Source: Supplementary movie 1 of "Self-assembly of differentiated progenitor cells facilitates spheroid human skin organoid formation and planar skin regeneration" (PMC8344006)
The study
The authors mix single-cell suspensions of human fibroblasts, keratinocytes and endothelial progenitors, in culture or in mouse skin wounds, and test how the cells arrange themselves and what human platelet lysate contributes.

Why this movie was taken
To follow the three cell types live after they are seeded together as single cells (2 keratinocytes : 1 fibroblast : 1 endothelial cell), probably in ultra-low attachment plates. Adult-type primary cells were labelled beforehand with fluorescent trackers: fibroblasts blue, endothelial cells (from umbilical cord blood) red, keratinocytes green. The colours mark which population a cell came from, not its activity or differentiation state. The medium is not stated for this movie; it probably contained platelet lysate. Single panel, inverted live-imaging microscope. The printed clock runs from 0.1 to 48.1 hours over 289 frames, about 10 min per frame (the methods say every 15 min). Scale bar 100 µm.

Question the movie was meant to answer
How do the three cell types move and position themselves relative to one another during the first two days after seeding, and when?

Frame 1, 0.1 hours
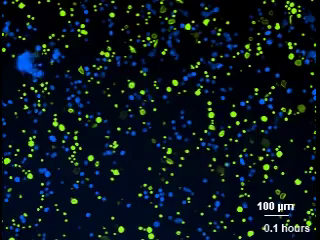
Three human skin populations have just been mixed as single cells: keratinocytes, which form epidermis through cadherin and desmosome contacts; dermal fibroblasts, which contract and deposit matrix; and endothelial progenitors, which can build vessel-like cords. Enzymatic dissociation has erased their tissue positions. On a surface that probably offers little adhesion, they should depend mainly on cell-cell contacts and the matrix they make or receive, possibly including fibrin from platelet lysate. The experiment asks whether these cells can find one another and sort into an ordered arrangement, and which population leads.

At 0.1 hours the system is essentially unorganised. Tracker-labelled keratinocytes and fibroblasts lie rounded and intermingled across the field, mostly single or in small chance groups, with no layers or cords. One fibroblast mass, roughly 100 µm across and blurred, is probably a clump left from dissociation or formed during mixing, since there has been little time for active assembly. Keratinocytes range from about 10 to 25 µm, consistent with a mixture of small basal-like and larger, more differentiated cells, though the tracker cannot confirm this; the few dim, collapsed, ring-like ones may be damaged or cornified. Endothelial cells cannot be clearly identified by their tracker yet, so their starting distribution remains open.

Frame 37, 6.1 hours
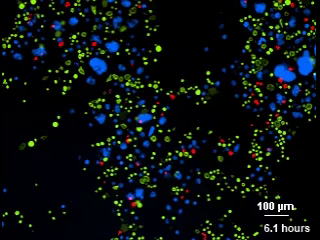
Fibroblasts are leading the assembly: they find each other first, while the other two populations stay mostly dispersed. Short fibroblast chains are already present by about 0.3 to 0.6 hours, grow into irregular clumps by 1 to 2 hours, and by about 4 hours round up into compact masses, the largest roughly 70 to 90 µm across. Rounding suggests cadherin adhesion plus actomyosin tension. The large starting clump drifted out of view; one of the new masses assembles here from a chain, while another enters already compact.

Endothelial cells are now identifiable as scattered singles and small groups, a few touching fibroblast masses; their late appearance may reflect settling into focus. Keratinocytes gather into loose groups but remain largely individual.

In the first hour all three populations slide together in one direction, at roughly 70 µm per hour on average, and this shared motion fades over the next hours. From about 3 hours they also draw into common bands, leaving broad cell-free gaps. Movement common to all three cell types points to fluid flow; fibroblast traction through a shared matrix, possibly fibrin from lysate, could add to it, but no matrix is visible. This is condensation with fibroblast self-sorting, not yet layering.

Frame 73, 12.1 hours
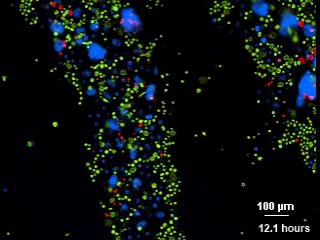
Fibroblast masses now fuse and the shared bands keep tightening. Two masses in the right-hand band touch by about 6.6 hours, merge by 8, and round into one body roughly 130 µm long by 9, liquid-like coalescence expected from cohesive, contractile cells. A smaller pair in the main band follows the same course, touching by about 7 hours and becoming one elongated body by 9. Endothelial cells sit along the edge of the large body and overlap it, so they are probably adhering to fibroblasts or entering the mass; this projection cannot separate the two. Another mass studded with endothelial cells enters through the gap and joins the top of the main band by 11 hours.

The cell bridge between the bands thins steadily and is almost gone by about 10 hours. Between 7.3 and 8.3 hours a group of fibroblasts and a few keratinocytes crosses the opposite gap, its largest member covering about 370 µm, and streams past two keratinocytes that stay put. That is too fast for crawling, so fluid flow is carrying loose cells, while the motionless ones are probably stuck to the plate.

Keratinocytes crowd along parts of the band margins, with fibroblasts more central, but remain round and mostly separate. This is early, incomplete segregation; keratinocytes may be carried passively, with no epithelial sheet yet.

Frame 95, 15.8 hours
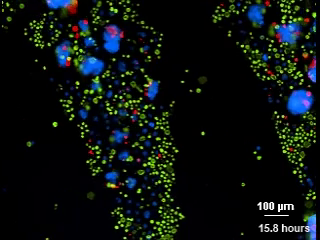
The system has moved from whole-band narrowing to local compaction and fusion. Band width changes little, while fibroblast masses keep coalescing. Two small ones on the band's flank join by about 14 hours, and another pair near its top becomes one body by about 14.6. The large elongated mass in the neighbouring band rounds to roughly 105 µm, as expected if cortical tension and cohesion minimise its surface.

Endothelial cells travel with these masses. In one, they go from scattered to clustered at one pole by 14.6 hours, so they may be sorting from fibroblasts. The same body changes from rounded to two-lobed from about 13.4 hours, however, so rotation that exposes two joined masses could look similar.

Keratinocytes become denser along a band margin, flanking the fibroblast-rich interior, and a few larger ones gather against a fibroblast mass. Most remain round and separate, with no sheet.

A small mixed aggregate leaves the band and crosses the gap between about 13.3 and 13.9 hours, passing a keratinocyte that stays in place, so flow still carries loose clusters while some cells hold to the plate.

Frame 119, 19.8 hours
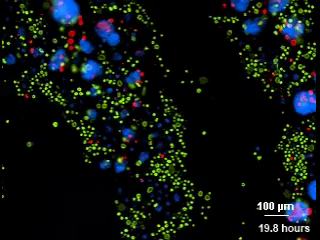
Fibroblast masses continue to coalesce locally, while the shared bands now bend and broaden instead of tightening. Two small masses near the top of the main band join by about 18.4 hours and compact within the next hour. A larger neighbouring pair stays two-lobed throughout, so cohesion does not always bring rapid rounding, perhaps because its cores have stiffened with matrix.

Endothelial cells on the band's flank stay attached as their fibroblast mass moves inward: their cluster passes from its inner side, beneath it, to its outer side. The whole mass probably rotated, so changing endothelial positions alone do not prove sorting. Another three endothelial cells line up between fibroblast masses, but remain round, not yet a cord.

Keratinocytes flank an interior of small fibroblasts in the lower band and pack into a rounder patch in the neighbouring band, still without a sheet. A large fibroblast mass appears briefly near 18.4 hours, then is gone, confirming drift; the bending could reflect flow or uneven matrix tension.

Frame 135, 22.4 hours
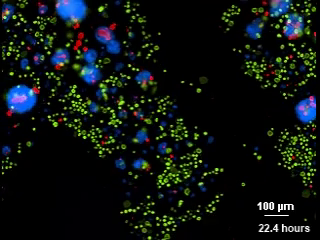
Fibroblast masses keep pairing and rounding, while endothelial cells stay with them. One elongated mass becomes nearly spherical by 22.4 hours, with endothelial cells collected into a streak over its centre; two others below the endothelial row, clearly apart at 19.8 hours, now touch. The older two-lobed pair still has not rounded. A roughly 125 µm mass enters, retreats and returns, with endothelial cells overlying its core and others at opposite edges. Endothelial cells may therefore be both internalised and surface-bound, though projection cannot prove it.

The endothelial row holds together but kinks after 21.6 hours as the fibroblast masses around it shift, which suggests linked cells being pushed, not yet a cord.

The main band shears and widens, passing over a lone keratinocyte that stays put, so that cell is probably stuck while the band slides. The lower keratinocyte margin, which flanked small fibroblasts, breaks open by 22.4 hours. That border was evidently loose and weakly cohesive, so I gave it too much weight as segregation.

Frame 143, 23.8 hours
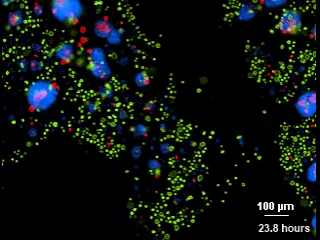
Fibroblast masses keep joining, and their endothelial cells travel with them. The pair below the endothelial row goes from touching to a shared neck by 22.9 hours and is one elongated body by about 23.1. It keeps its waist at 23.8, and the older pair nearby is still two-lobed, so adhesion is quick while rounding is slow, probably limited by matrix or internal stiffness.

The 125 µm mass slides inward with its edge endothelial cells still at opposite sides and a streak still over its core, which tilts only slightly. This stable pattern shows that the endothelial cells are firmly attached, but not whether the streak lies inside the mass or on its near or far face. In the lower band, a small fibroblast mass turns so that its keratinocyte-endothelial cap passes from its side to beneath it, which fits mixed adhesion carried by rotation.

The endothelial row stays beaded and spreads slightly, so it is not yet a cord. The lower keratinocyte opening closes again while other keratinocytes scatter into the gaps, confirming how weakly they cohere.

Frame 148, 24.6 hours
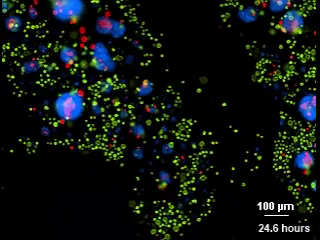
Fibroblast masses keep fusing, and the mixed ones move as single cohesive bodies. Two small neighbours left of the endothelial row come together by about 24.1 hours and share one elongated outline by 24.6. The pair below the row has largely filled in its waist, so its rounding was slow rather than arrested, whereas the older pair still shows two lobes and mainly pivots.

The large mass travels a further 130 µm or so inward. Its endothelial streak turns from oblique to nearly upright but remains central, while its edge endothelial cells shift around the rim in the same direction, as parts of one rigid body would. A turn in this plane would keep a central streak central at any depth, so it shows cohesion rather than proving an endothelial core; one edge cell's temporary loss suggests some out-of-plane rolling too. A mass entering from the neighbouring band has a similar central endothelial signal and a peripheral cluster.

Keratinocytes remain mostly round and separate. Their lower patch pulls away from the band above, again showing weak cohesion, while a few cling to the large mass's rim, not enough for a covering layer.

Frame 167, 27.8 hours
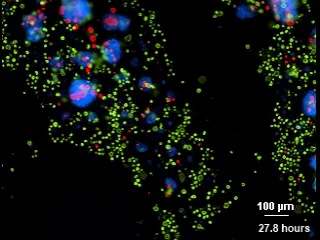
Fibroblast masses keep merging and rounding, while mixed aggregates begin to include keratinocytes more tightly. In the neighbouring band, two masses join into one elongated body by about 26.1 hours; near the main band's upper flank, an endothelial-rich mass meets an incoming fibroblast mass by 26.8. The pair below the endothelial row shortens and thickens, as slow cohesive rounding predicts, but the older pair remains bilobed with its endothelial cells in one lobe.

In the large mass, the endothelial streak and edge cells turn together, supporting bodily rotation. One edge cell now overlaps the streak, which could mean rolling across the face or being taken in.

Keratinocytes pack against a small fibroblast mass, and an out-of-focus keratinocyte clump bridges two masses as they draw closer. Most others stay loose; the lower patch splits. The band's lower margin pulls into a smooth arc, suggesting tension across a shared matrix, though flow could contribute. The endothelial row remains beaded.

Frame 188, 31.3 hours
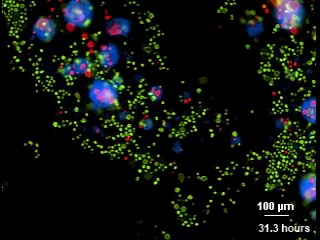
Fibroblast masses now finish rounding, while loose keratinocytes straggle across the gap between the bands. The endothelial-rich mass and its fibroblast partner on the upper flank become one sphere by about 29.4 hours, roughly 95 µm across. The older bilobed pair also fills out into an oval, so its rounding was slow rather than blocked. Two small masses left of the endothelial row touch by about 30.1 and share an outline by 30.8, the fusion sequence starting again.

In the large mass, the endothelial streak becomes a compact patch reaching toward one rim by 31.3. The endothelial cells may be clustering, but out-of-plane rotation could shorten the streak too. In the neighbouring band, the fused mass now reaches about 130 µm and carries endothelial signal over most of its face, so this enrichment is not confined to one spheroid. More keratinocytes gather at the large mass's rim, and a keratinocyte-studded small mass touches it; coverage remains patchy.

After 29.4, the keratinocyte-endothelial-capped mass crosses the gap, covering nearly 500 µm in about 1.5 hours to reach the neighbouring band. Such rapid travel favours flow, though matrix traction could contribute. The endothelial row stays beaded.

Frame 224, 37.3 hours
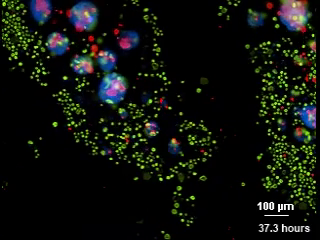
Mixed spheroids now gain keratinocytes largely by fusion, rather than by single keratinocytes joining one at a time. The keratinocyte-studded small mass touching the large one is absorbed by about 33.3 hours, first as a keratinocyte-rich cap. By 34.3 they share an oval outline, and by 37.3 keratinocytes form curved patches at both ends of the mass around a persistent central endothelial cluster. This suggests spreading over the fibroblast surface, possibly through differential adhesion, but rotation could also expose them. Coverage remains incomplete.

The new pair left of the endothelial row fuses by 32.3 hours, then takes until about 36-37 to round. The endothelial cell that has long hung from the edge of this pair's older member merges into its endothelial patch by about 34. The lowest row cell meets the rim of the fibroblast mass below the row by 34.6 and can no longer be told from its rim endothelial cells by about 36. The remaining row cells stay round, so spheroid incorporation, not cord formation, is the visible outcome. Three spheroids now cluster closely, probably toward another fusion.

The loose keratinocyte bridge between the bands parts by 33.3 hours; most free keratinocytes still form no sheet.

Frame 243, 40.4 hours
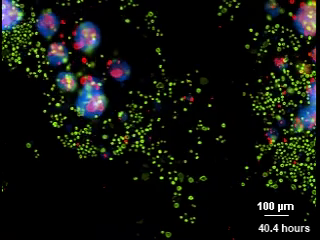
The large mixed spheroid now fuses with its small upper neighbour, repeating the touch, neck and slow rounding sequence. They meet by about 37.8 hours, share a neck by 38.3, and the neck broadens until, at 40.4, they form one pear-shaped body roughly 170 µm long. The fibroblast body becomes continuous first: each lobe keeps its own endothelial cluster, so any joining of the endothelial cores would have to come later. Keratinocyte patches lie along the flank and junction, still not a complete coat.

The lower of the two remaining row endothelial cells touches the smaller lobe's tip from about 37.6 hours and stays against it, still round, while the other stays separate; this is attachment, and still no cord. The keratinocyte-rich third spheroid moves clear, so the three-way fusion I expected has not happened; its endothelial signal shifts from one side toward the centre, through sorting or rotation.

Two small mixed aggregates leave the main band and, by about 39.9 hours, probably reach the neighbouring one. Such fast passage as loose keratinocytes scatter points to flow, not migration.

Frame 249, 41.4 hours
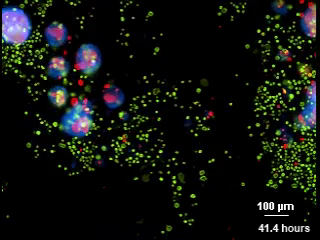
The fused spheroid is now slowly rounding as its cohesive fibroblasts reduce their shared surface: the pear shortens only by about 5 to 7 µm within the hour, still roughly 165 to 170 µm long, and widens slightly as the small lobe sinks into the large one. Its two endothelial clusters still do not touch, so fibroblast continuity continues to run ahead of any joining of the endothelial cores. Keratinocyte signal lies in streaks across the junction and upper face, still not a complete coat.

The endothelial cell at the small lobe's tip stays round and now sits at its shoulder, so it is at best attached, not incorporated.

The neighbouring spheroids travel with the pear by up to about 120 µm, turning clockwise as a group without fusing, while a lone keratinocyte beyond them stays put. This suggests a local fluid swirl, or a shared matrix carrying them, rather than individual migration. A spheroid roughly 155 µm across, with endothelial signal overlapping most of its fibroblast area, enters beside them, showing that mixed composition is not limited to this cluster.

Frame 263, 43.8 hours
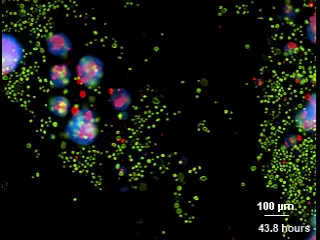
The spheroids are now remodelling internally more than merging. The fused pear goes on rounding slowly, shortening by about 10 to 15 µm over these 2.4 hours to roughly 150 to 155 µm long with little change in width, and its waist smooths as the small lobe settles in. The small lobe's endothelial spots gather into one compact patch by about 42.6 hours, closer to the large lobe's cluster though not clearly joined. In the uppermost small spheroid, endothelial cells form a smoother, rounder patch within a fibroblast rim. Similar consolidation in two bodies makes endothelial cohesion more likely than rotation alone, although no tubes or lumens can be seen.

Endothelial recruitment is selective: one cell seems to settle on that small spheroid's rim by about 43 hours, while the two remaining row cells stay round and separate. In the neighbouring band, a loose fibroblast-endothelial group compacts, so assembly is still starting anew.

The spheroids shift together by about 45 µm without new fusion. A small endothelial group crosses the gap within about 0.7 hours, pointing to flow. Most keratinocytes stay loose, with patchy coverage.

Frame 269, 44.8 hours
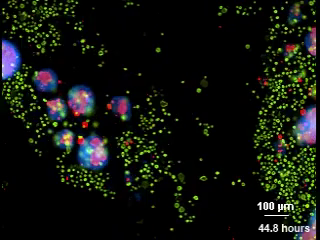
The spheroids now reposition mainly as a group, while assembly continues on a small scale. A small keratinocyte-fibroblast aggregate beneath the endothelial-rich spheroid nearest the gap attaches by about 44.3 hours and becomes a keratinocyte-bearing tail by 44.8, again adding keratinocytes by fusion. Its endothelial patch turns upright, probably because the joined body pivots.

Most of the main cluster travels roughly 115 to 160 µm while that endothelial-rich spheroid moves only about 25 µm, so the group turns counterclockwise, opposite to its earlier swirl; several gap keratinocytes barely move. A small fibroblast aggregate crosses about 300 µm to the neighbouring band within half an hour. Both observations favour changing flow over directed migration.

The fused pear shortens only slightly and keeps two distinguishable endothelial clusters, so internal rearrangement remains slow. In the large spheroid above it, rim endothelial cells blend into a broader patch, through incorporation or rotation. That spheroid nearly touches its smaller left neighbour, without fusing. The two row cells remain round, and the coat is still patchy.

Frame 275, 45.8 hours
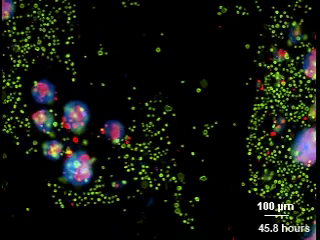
The spheroids mainly tumble and drift apart rather than fuse, so proximity alone does not commit them to merging. The large upper spheroid and its smaller left neighbour, nearly touching before, separate by roughly 30 µm while the cluster moves about 50 to 100 µm. Several gap keratinocytes stay put, again favouring flow over migration.

Distinct round endothelial cells reappear on the large spheroid's lower-left rim, so rotation probably explains the blending I reported, not incorporation. Its left neighbour's endothelial signal also shifts to one side between 45.4 and 45.6 hours, too fast for convincing sorting.

Cohesion still acts within joined bodies: the endothelial-rich spheroid draws in its keratinocyte-bearing tail, becoming rounder with a small keratinocyte cap. The fused pear is nearly oval, its two endothelial clusters close but distinguishable. One remaining row cell, now overlapped by a keratinocyte, sits between two spheroids; the other stays round. Keratinocyte coats remain patchy.

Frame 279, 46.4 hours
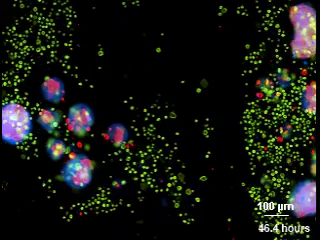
Large mixed spheroids now arrive with broad endothelial-fibroblast overlap, showing that assembly has gone further outside this field than in the small cluster. One, about 175 µm across, comes in beside the main cluster. Another, more than 230 µm long, enters the neighbouring band with a waist, as expected of two spheroids still fusing. Unlike the smaller ones, both carry endothelial signal nearly to the rim, under scattered keratinocytes. That could mean cells mixed throughout or a core seen through a thin fibroblast shell; neither has a closed keratinocyte coat.

The neighbouring band's large spheroid travels about 220 µm in 0.6 hours, while a small aggregate in the same band shifts only about 30 to 40 µm. Keratinocytes give way around it and gap cells stay put, so it probably rolls or is carried by flow through weakly adherent cells. Two small mixed aggregates there draw closer.

The main cluster shifts slightly without fusing, and the pear keeps two endothelial patches.

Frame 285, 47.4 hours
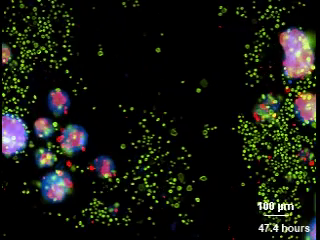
Fibroblast cohesion is still building new mixed spheroids and rounding older ones. The two small aggregates approaching each other in the neighbouring band make contact by about 46.9 hours and form one compact body, roughly 105 µm across, by 47.4, with endothelial cells at one edge and keratinocytes scattered over it. The fused pear is now almost round, about 140 by 120 µm, about ten hours after first contact, yet it keeps two endothelial patches: body shape relaxes well before any endothelial merging.

Along the visible inner side of the large spheroid beside the main cluster, keratinocytes form a beaded line outside a thin fibroblast edge and stay with it as it shifts. This is the most coat-like arrangement so far, but its outer side is out of view and loose keratinocytes lying alongside or beneath could mimic it. Elsewhere attachment is weak: one keratinocyte overlapping a small spheroid ends up clear of its edge.

The main cluster turns clockwise, fastest after 47.1 hours, while gap keratinocytes stay put, again pointing to flow.

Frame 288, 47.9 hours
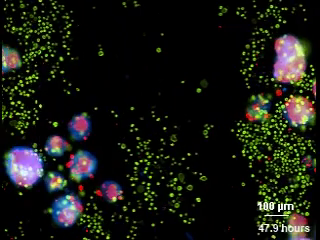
As two days approach, the spheroids keep their composition while flow moves them; none of the followed bodies fuses. The main cluster travels about 85 to 140 µm, and a lone keratinocyte among them stays put as they pass, so it was stuck to the plate rather than to the small spheroid it had neighboured. The large spheroid closes on the keratinocyte-rich one, nearly touching.

The large spheroid, now fully in view, has keratinocytes beading mainly its inner side, while most of its upper and outer rim is bare fibroblast edge. It therefore has no closed coat, and some of the beading may be loose keratinocytes it lies beside.

The uppermost small spheroid shows the clearest order, a compact endothelial patch inside a fibroblast rim with a few keratinocytes outside, probably from endothelial cohesion. The fused pear still holds two endothelial patches, and the large neighbouring-band mass keeps its waist.

Thus fibroblasts aggregate first, endothelial cells cluster within them, and keratinocytes remain a partial covering, most still unattached.

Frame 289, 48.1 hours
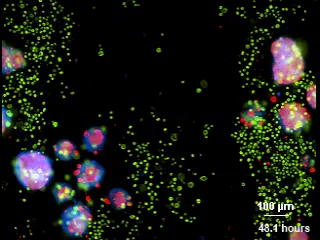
Over these last minutes the spheroids turn and travel as intact bodies, without fusing. The main cluster moves about 45 to 80 µm while the keratinocytes in its path stay put, so flow again explains the motion best. The uppermost small spheroid turns clockwise by roughly 20°: its rim endothelial cells and keratinocyte rotate together around a central endothelial patch, so those rim cells are truly attached rather than chance overlap. The free endothelial cells travel along but remain round.

The large spheroid and the keratinocyte-rich one move slightly apart, again showing that closeness does not ensure fusion. Several keratinocytes beading the large spheroid's inner edge no longer line it, so even that partial rim was mostly loose or overlapping cells.

By 48 hours, fibroblast cohesion has built the spheroids and endothelial cells have clustered within or over them. Keratinocytes only partly cover them, with no closed epidermis-like layer or visible vessel network.

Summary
Fibroblasts drive the assembly, while endothelial cells and keratinocytes join later and to different extents. At 0.1 hours, keratinocytes and fibroblasts lie intermixed, mostly as single cells; endothelial cells cannot be identified. Fibroblasts form chains within the first hour, clumps by 1-2 hours and compact masses by 4-6, while all three populations drift together and gather into shared bands, largely with flow; matrix traction may contribute. From about 6.6 hours the masses repeatedly touch, form a neck and round up, probably through cadherin adhesion and actomyosin tension. Separate small fibroblast bodies fall from about 140 in view at 4 hours to fewer than 10 after 42, through incorporation, drift or tracker fading. Endothelial cells attach to the masses by 6-12 hours; central streaks are visible by 22.4 and broad patches by 37-44, probably through endothelial cohesion. Keratinocytes join late, partly when keratinocyte-rich aggregates fuse with spheroids (31-45 hours). Most stay loose, and no closed epidermal layer or vessel network is visible. In other work, fibroblasts were likewise needed for stem-cell-derived keratinocytes to form dense spheroids, which by day 5 had a continuous keratinocyte periphery (PMC13072246), and endothelial cells did not form networks in dermal-fibroblast spheroids (PMC6315484).

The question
The movie answers this partly. The order is clear: fibroblasts aggregate first (1-6 hours), endothelial cells attach and then concentrate centrally (6-28 hours; see 22.4), and keratinocytes collect on the spheroids mainly after about 30 hours (37.3, 44.8). Averaged over the spheroids in view, endothelial signal covers about 10% of both rim and centre at 16-22 hours, but about 11% of the rim and 43% of the centre at 22-28, and 18% against 89% after 41. Cells scattered over the surface of tumbling spheroids should not give this, so an endothelial-rich interior is likely, though only sections could prove it. Keratinocytes cover under a tenth of the projected area, with no rim preference at the end. How cells move is unresolved: spheroids and loose clusters pass stationary keratinocytes, so flow dominates much of the motion and individual migration cannot be measured. Without a comparison condition, the movie says nothing about the lysate's contribution.

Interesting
1. Spheroids change from mostly fibroblast signal with a narrow endothelial streak (22.4 hours) to broad endothelial signal with a thin fibroblast rim (44.8, 48.1). Fibroblast signal over the centres roughly halves meanwhile, and remaining single fibroblasts dim too, so tracker fading may contribute alongside endothelial expansion or fibroblast loss. I am confident of the trend, less of the cause, because spheroids enter and leave. Confocal sections with CD31, vimentin, EdU and caspase-3 would test it.

2. Fusing bodies neck within an hour but round ever more slowly: the pear takes about ten hours to become nearly round (37.8-47.4), while its endothelial patches remain separate. Fibroblast tension may relax shape faster than endothelial cells rearrange. I am fairly confident of the timing. Blebbistatin and N- or VE-cadherin blockade during paired-spheroid fusion would test the mechanism.

3. Most free keratinocytes never cohere, and many look ring-like after the first hours. They may be differentiated, dying or low in cadherin, unlike those that attach. This is a guess; viability dye, keratin 14, involucrin and E-cadherin staining of free versus attached cells would test it.

